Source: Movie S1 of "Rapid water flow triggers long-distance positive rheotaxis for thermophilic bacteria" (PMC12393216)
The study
The authors put T. thermophilus, a rod-shaped, non-flagellated, heat-loving bacterium with type IV pili, in chambers on a heated microscope stage and film single cells on glass with and without water flow. They also study pilus mutants and related species.

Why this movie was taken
It is the no-flow baseline for the flow experiments. Wild-type cells of strain HB8 are on a glass surface in nutrient-free buffer, with no water flow; the paper gives 70°C as the observation temperature. There is one panel and no fluorescent marker: it is dark-field microscopy, so cells appear bright on black because they scatter light. The printed clock runs from 00:00 to 01:00 (min:s), and the images are about 1 s apart; the file repeats frames, with about 61 distinct images among 242. Scale bar 30 µm.

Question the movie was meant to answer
What do individual wild-type cells do on the glass over 1 min without water flow, and if any change position, how far and in what directions?

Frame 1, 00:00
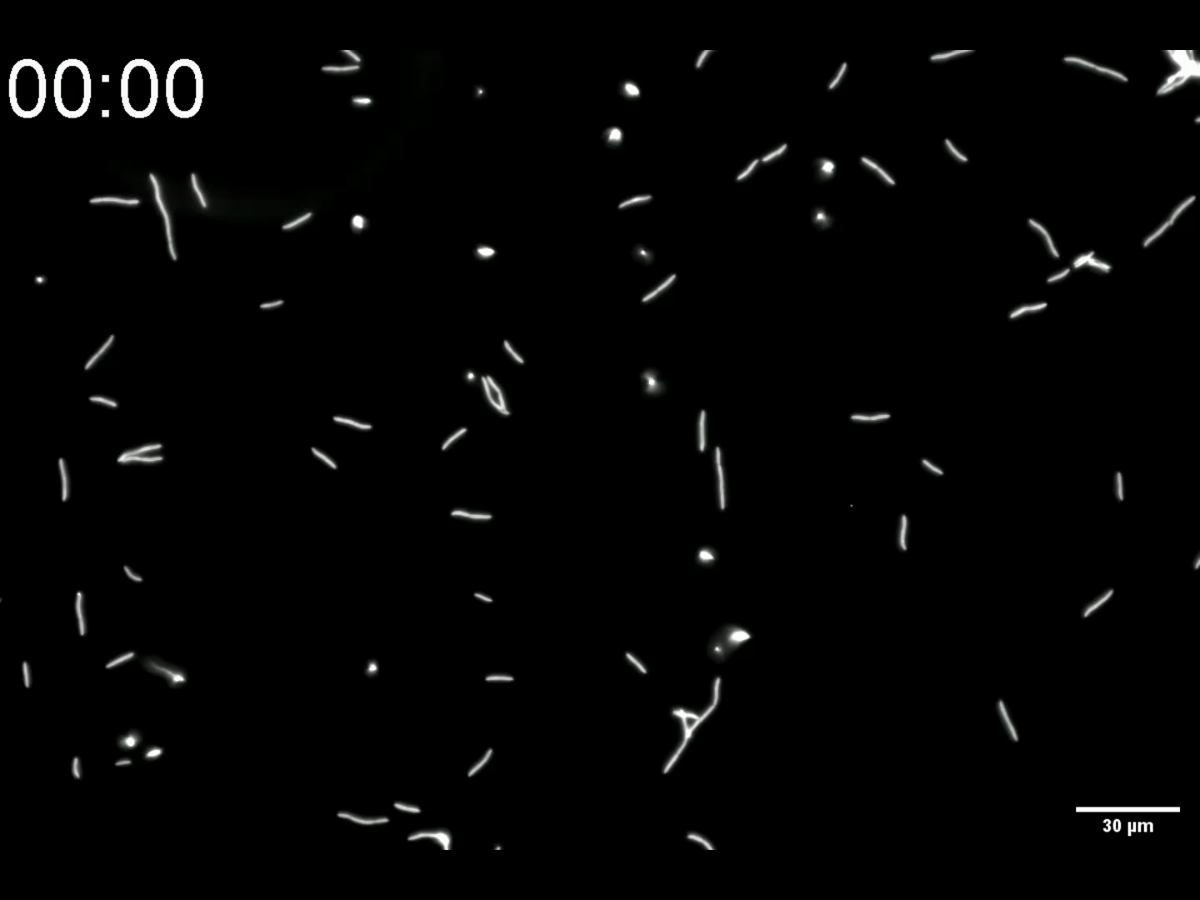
Single Thermus thermophilus rods have settled on glass at the heat they normally live in, and the question is whether they crawl there with no current to push or orient them. The species has no flagella. From other work, its type IV pili are thin filaments built mainly at the cell poles: one ATPase motor drives assembly of pilin subunits, the pilus tip sticks to the surface, and a retraction ATPase then disassembles the filament from its base, pulling the cell forward. Pili at both poles could let a cell reverse or stall in a tug-of-war. The buffer lacks nutrients, so movement would have to run on the cells' existing energy stores, and growth should be negligible within a minute.

At time zero most cells lie flat and well separated, roughly 5–15 µm long, pointing in many directions with no obvious common axis. A few reach about 25 µm and are probably undivided chains. Some cells touch side by side or form small branched clumps. The compact, intensely scattering spots are probably rods standing on one pole and seen end-on, though rounded cells or debris could look similar. Pili are too thin to see here, and one frame cannot show who is moving.

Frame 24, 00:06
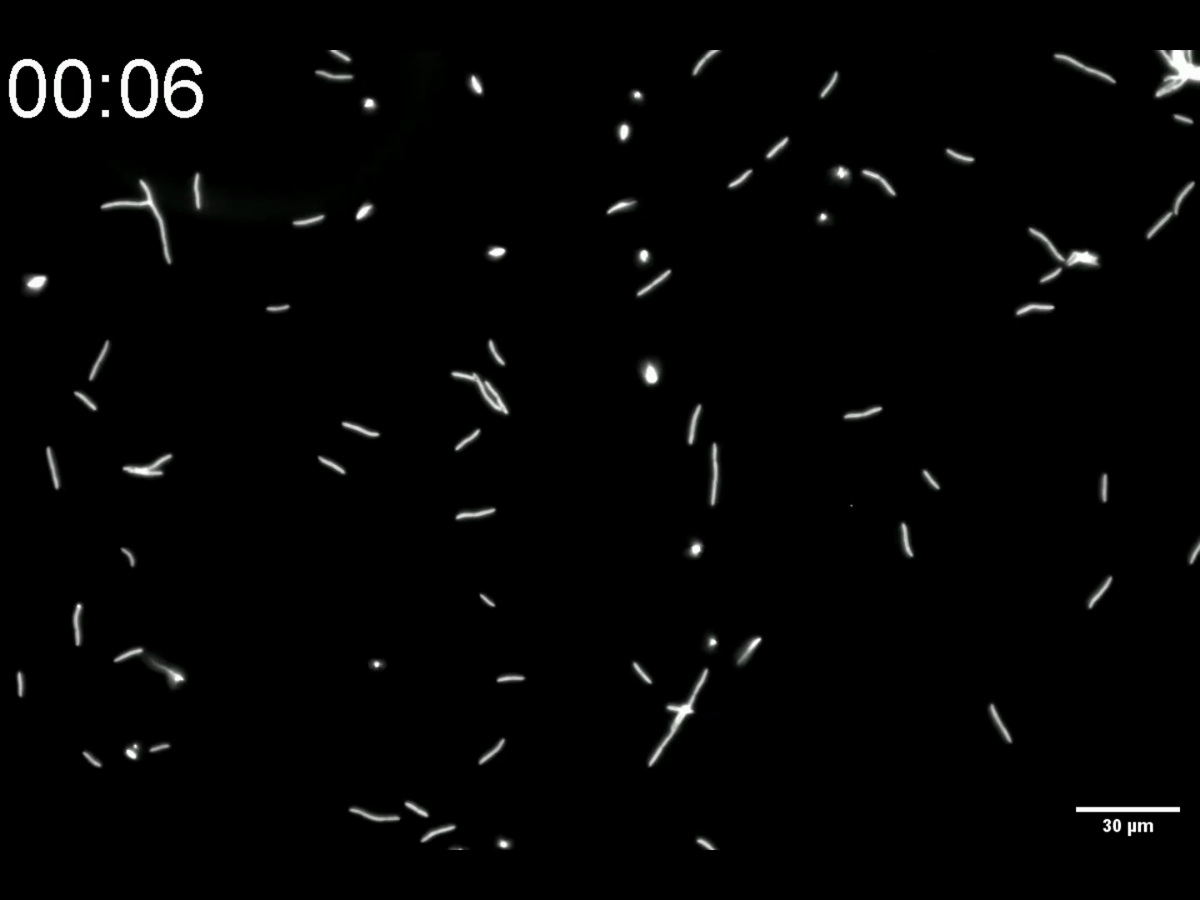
Individual rods are already crawling, slowly and each on its own course. Many shift about 3–5 µm in 6 s, or roughly 0.5–0.8 µm/s, and neighbours go opposite ways. One rod at upper left advances along its axis until its pole meets a longer cell, while one near the right edge slides sideways by nearly half its length. Such scatter argues against residual flow and fits pili pulling from one or both poles, though the pili are unseen and thermal jostling could add to it.

Other cells pivot on the glass. A compact spot beside the paired rods tips over within about 3–4 s and lies flat, and a flat rod at lower left briefly becomes a spot before lying down at a new angle. This supports the end-on reading for at least these spots; one pole probably stays anchored while the other lets go. In the branched clump, a bent cell straightens and the loop closes, so its members also remain mobile.

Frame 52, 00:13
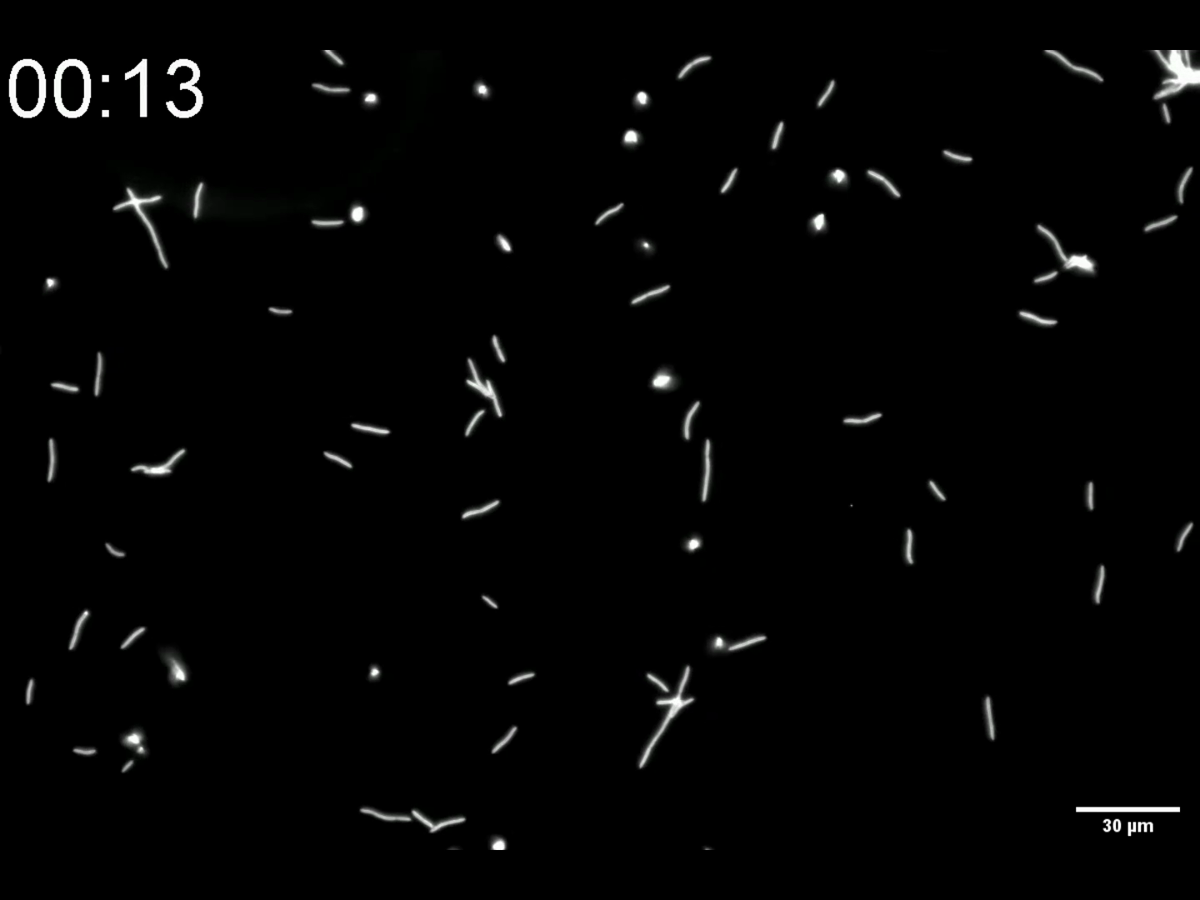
The cells keep moving separately, and their activity varies widely: over these 7 s several rods travel about 5–7 µm (up to roughly 1 µm/s), while others on the same glass shift under 1 µm. The slow ones may have no pilus pulling, or pili pulling against each other at opposite poles. Headings still show no common bias. A short rod at far left backs away from its longer neighbour while turning, and another moves toward an upright cell. About a third of the rods swing by 20° or more, and most of these also travel 2–5 µm, as expected if the two poles are pulled unequally while the cell advances; a few turn nearly on the spot.

Contacts do not stop the cells. At upper left the crossing rod slides about 4 µm along its own axis across the longer cell, and the looped clump splays open. A tilted rod near the crossed cells of the lower clump drops flat within about 1 s. Most upright cells stay up, drifting only about 1–4 µm as their scatter fluctuates, probably because the free end wobbles above an attached pole.

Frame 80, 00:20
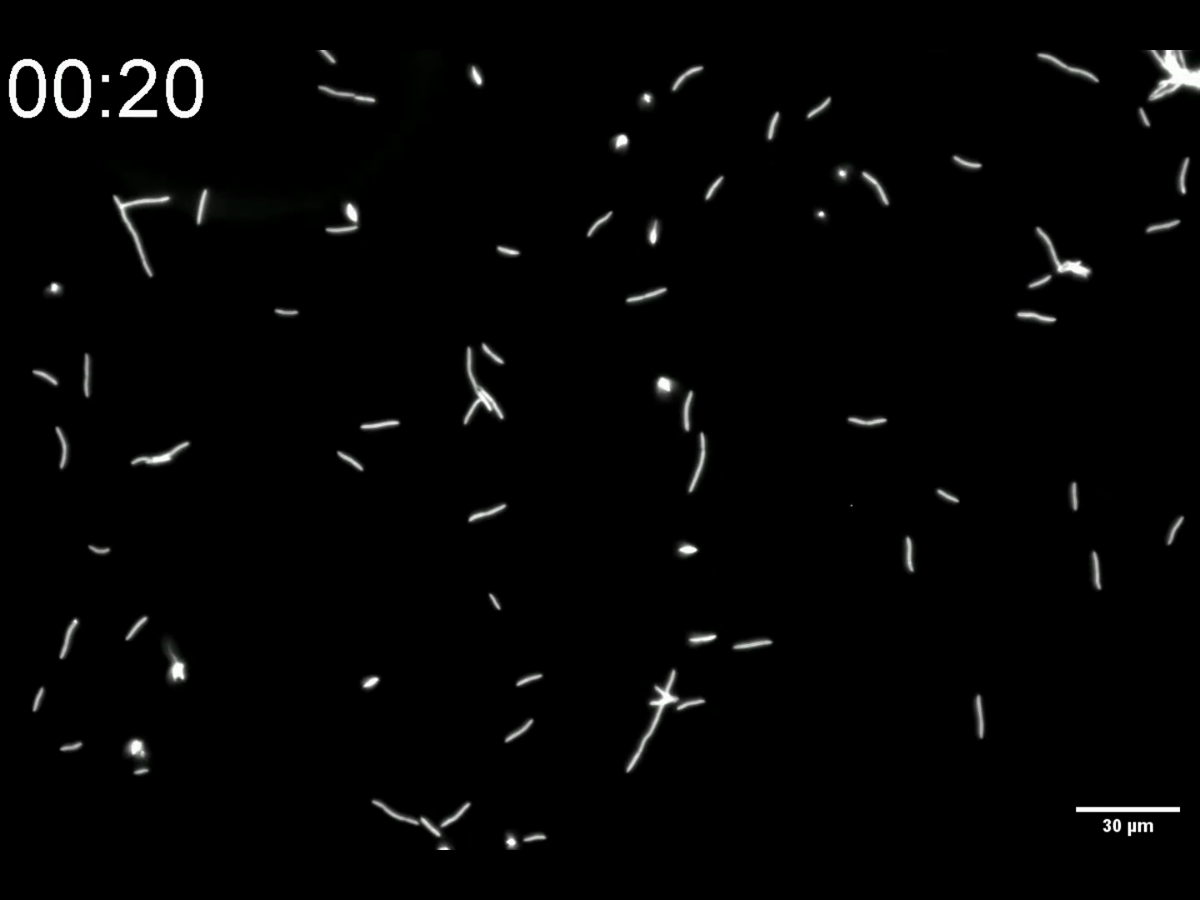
The rods still move independently with no shared heading, and their flat and upright postures look reversible. The fastest cover about 5–6 µm in these 7 s, close to the earlier speed. At far left, a short rod moves away from its long neighbour while a curved rod just below heads off roughly at right angles to it. Several long rods travel about 3–5 µm broadside; pili pulling obliquely from both poles could do this.

At least three upright or tilted cells have lain down. The one beside the flat rod above the lower clump was still end-on at 00:18 and flat by 00:20. Near the top left, an upright cell goes down at 00:15 against the pole of a flat rod, and by 00:18 the two share one outline that could pass for a single long cell. Near the top edge, another tips nearly flat, stands again within about 2 s, then leans over, so one pole probably keeps hold throughout.

The long mid-field rod stays straight until 00:18, then bows as its lower end swings about 3 µm, suggesting a localized pull on a flexible cell. The crossed pair slides apart into a V, and a rod projects farther from the lower clump, so these contacts remain loose.

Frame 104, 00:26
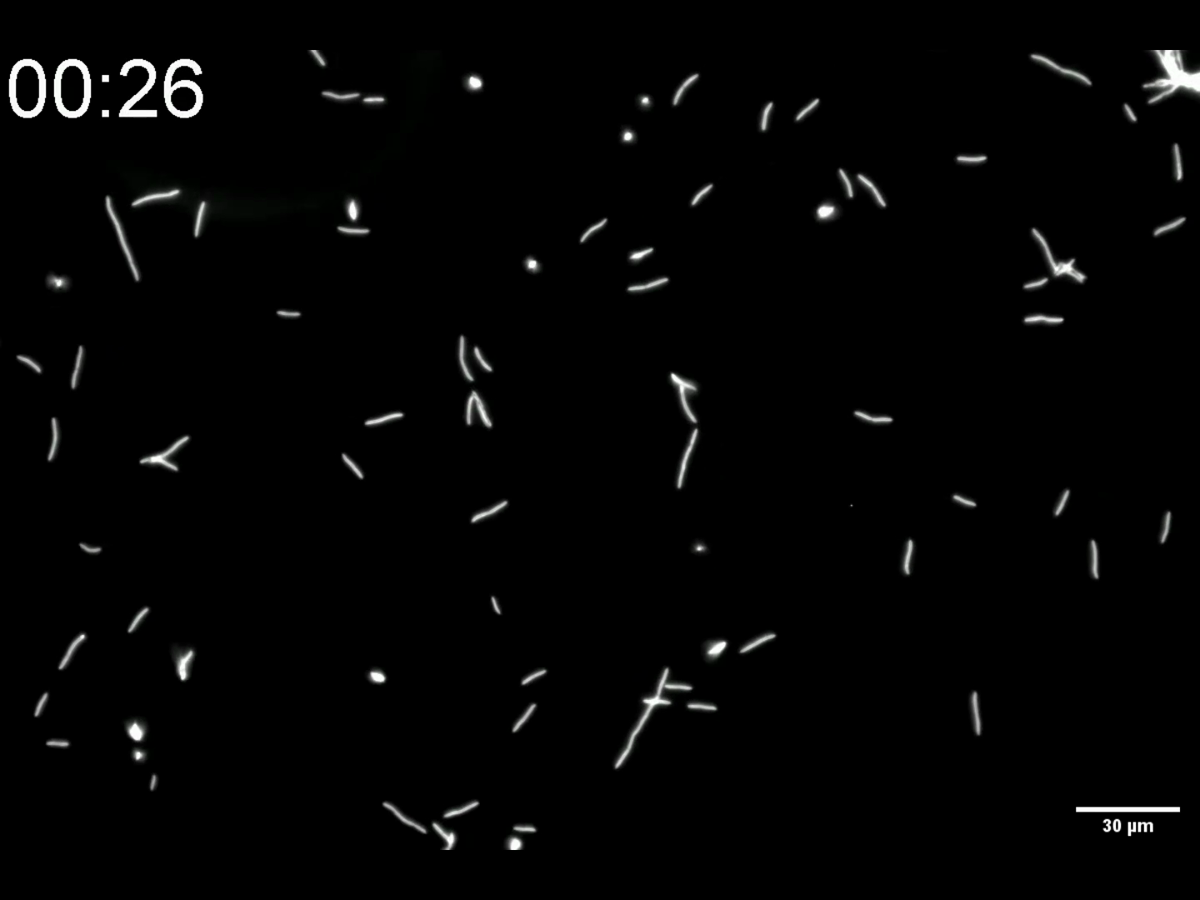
Rods are now standing up as well as lying down, so the postural cycle runs both ways. The clearest case is a short rod right of the upper-left spot-and-rod pair: it crawls about 3 µm along its axis, then between 00:24 and 00:25 rises onto what was its leading pole and stays upright. Above the lower clump, the cell that had lain down at 00:20 is tilting up again by 00:21 and end-on by 00:22, wobbling. Retracting pili probably hold the attached pole while the other loses its grip; *Pseudomonas* and *Myxococcus* also orient vertically on type IV pili [PMC12024867]. Elsewhere, at least three upright cells tip over, one across the end of its neighbour.

Flat cells still scatter without a shared heading. The fastest, at far left, covers about 6 µm (roughly 1 µm/s), while several shift under 1 µm.

Contacts keep loosening: the upper-left V separates, and the mid-field clump splits as its long rod comes free. Near the top left, the apparent single long rod resolves at 00:24 into two cells end to end. One of them is the cell that lay down there at 00:15, so this was a loose pole contact, not a dividing chain.

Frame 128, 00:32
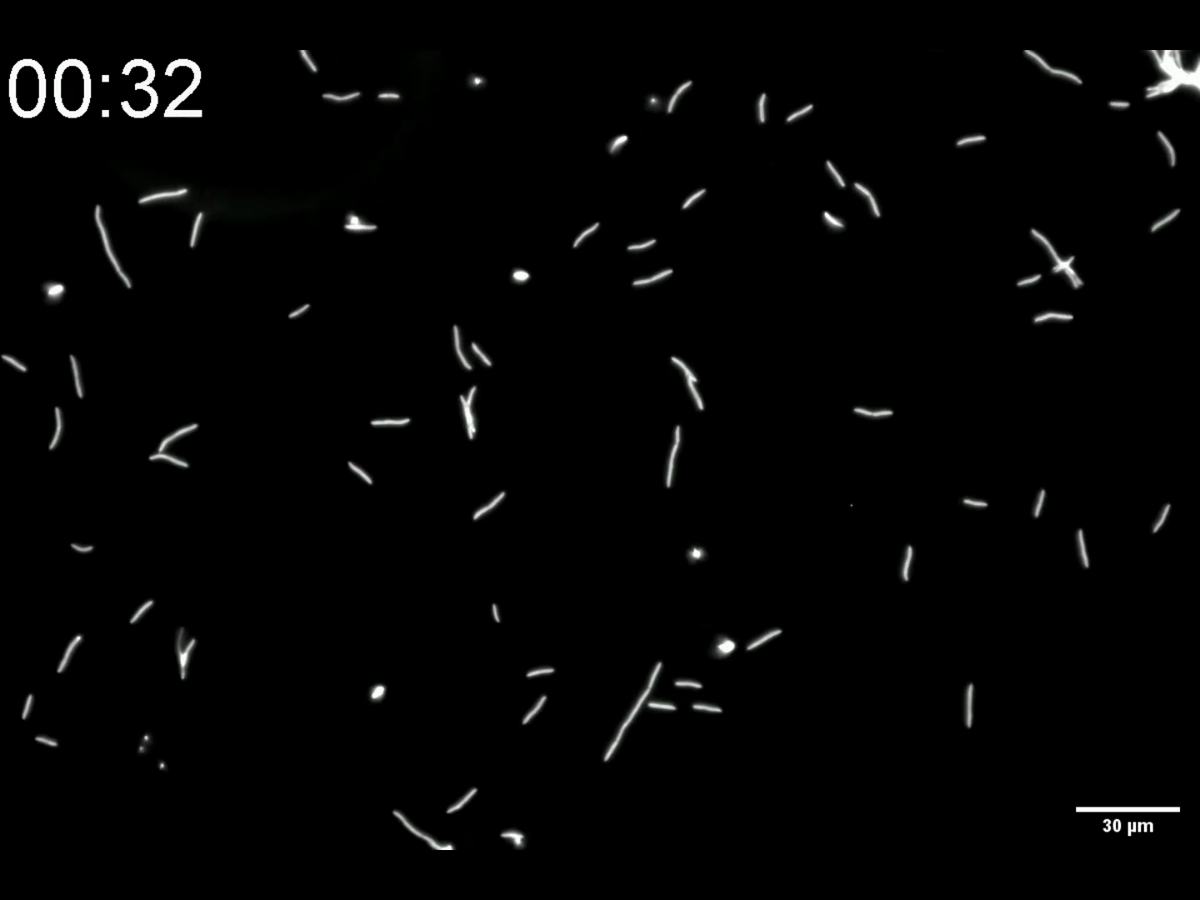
The standing and lying-down cycle can be very fast: the upright cell above the lower clump drops flat at 00:29 and is end-on again, still wobbling, by 00:30. Probably one pole stays anchored while pili or chance contact bring the free pole to the glass, where its grip fails almost at once. In the upper-left spot-and-rod pair, the upright cell lies down alongside its partner by 00:28, and one of the two rears up again about 2 s later.

Flat cells keep their independent headings. The fastest, a short rod toward the right, travels about 6–7 µm mostly broadside (roughly 1.1 µm/s), while its neighbour moves the other way and others shift under 2 µm.

Contacts remain temporary. The end-to-end pair near the top left opens a gap of about 5–6 µm, and the crossed rods in the lower clump slide off each other. In mid-field, the V holds three cells, two of them stacked in one arm; they overlap and then splay from the opposite end, so their contact is not a fixed hinge.

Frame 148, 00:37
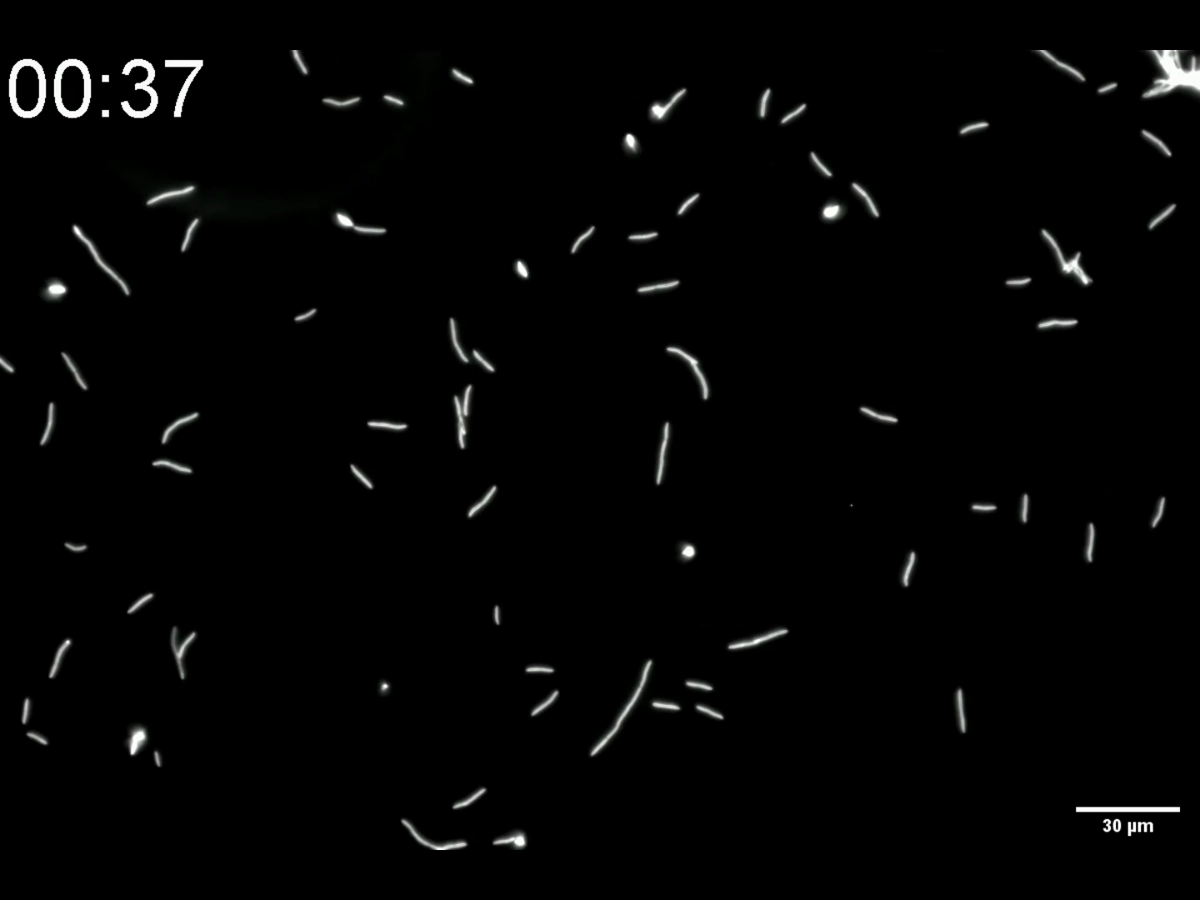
The cells show that standing is a phase most can leave: an upright cell near the top edge lies flat by 00:35, and one of two faint spots at lower left brightens, then becomes a rod about 3–4 µm long, so that spot was a cell rather than debris. Others only lean and recover: an upright cell at upper right, partly tipped at 00:32, is end-on again from 00:33. Near the lower long rod, an upright cell moves toward its flat neighbour while still standing, then drops end to end with it at 00:36; pole-anchored pili could both pull it along and lay it down.

The long rod at far left pivots steadily: one pole sweeps 8–9 µm while the other shifts under 2 µm, as expected if only one end is being pulled. Headings remain independent: a short rod at upper right covers about 6 µm (1.2 µm/s), while two lower neighbours converge. The left V separates, so touching cells still do not stay bound.

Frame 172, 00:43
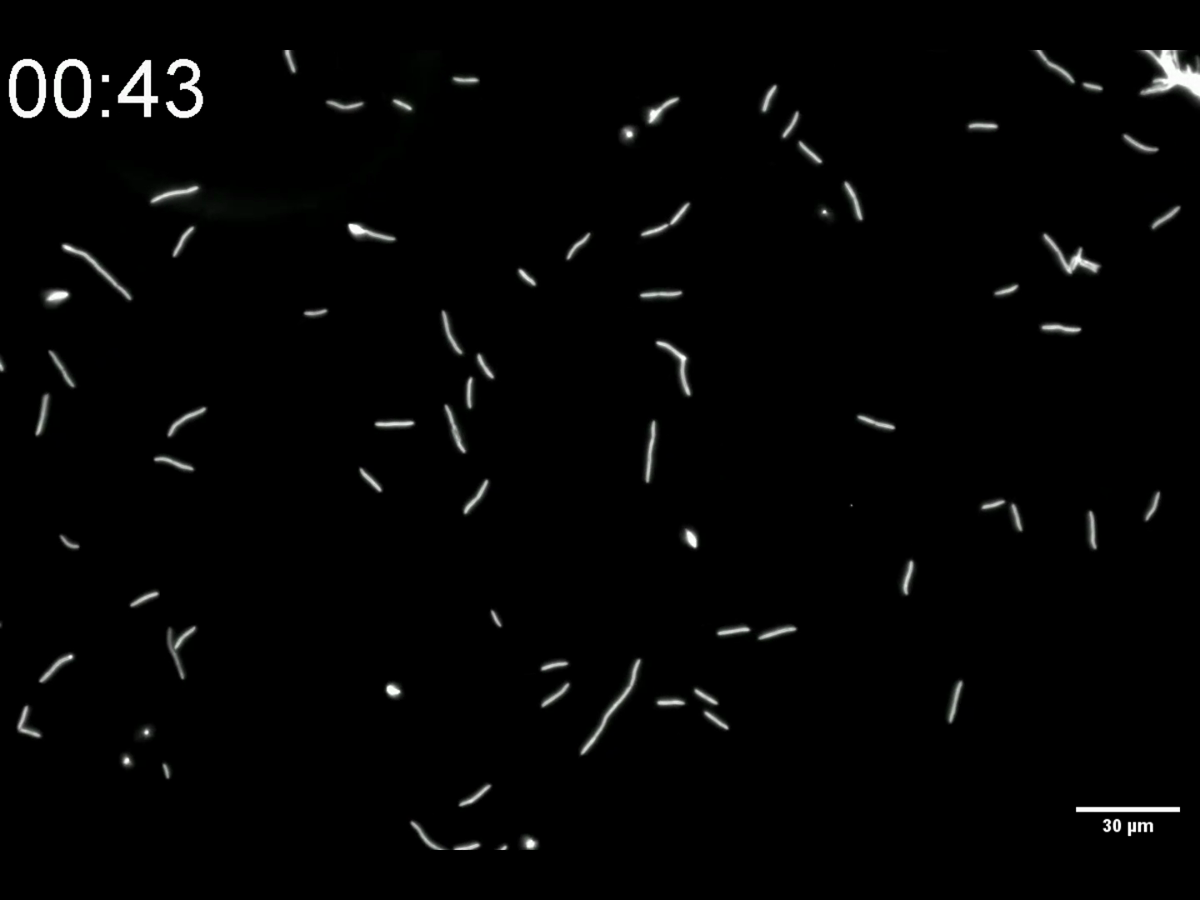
The cells keep making and breaking contacts while each is pulled separately. The pair that fell end to end near the lower long rod parts by 00:40 and opens a gap of about 3 µm. In mid-field, one of the three overlapping cells pulls free, leaving the other two laid along each other as a single outline about 15 µm long. Meanwhile two upper mid-field rods crawl into end-to-end contact, so touching looks like chance rather than adhesion. The smooth curve above centre folds into an angular kink as its lower arm swings about 5 µm. It consists of the upright cell that fell at 00:26 and the neighbour it landed on, so the sharp bend marks where two separate cells touch at their poles, probably pulled in different directions.

The far-left long rod continues its pivot: one pole sweeps another 6–7 µm while the other moves under 2 µm. A central upright cell lies down at 00:42, then tilts back up within a second, about 4 µm from its start. At lower left, one bright mass resolves into two separate upright cells. Other flat rods move up to 4–5 µm, still without a common heading.

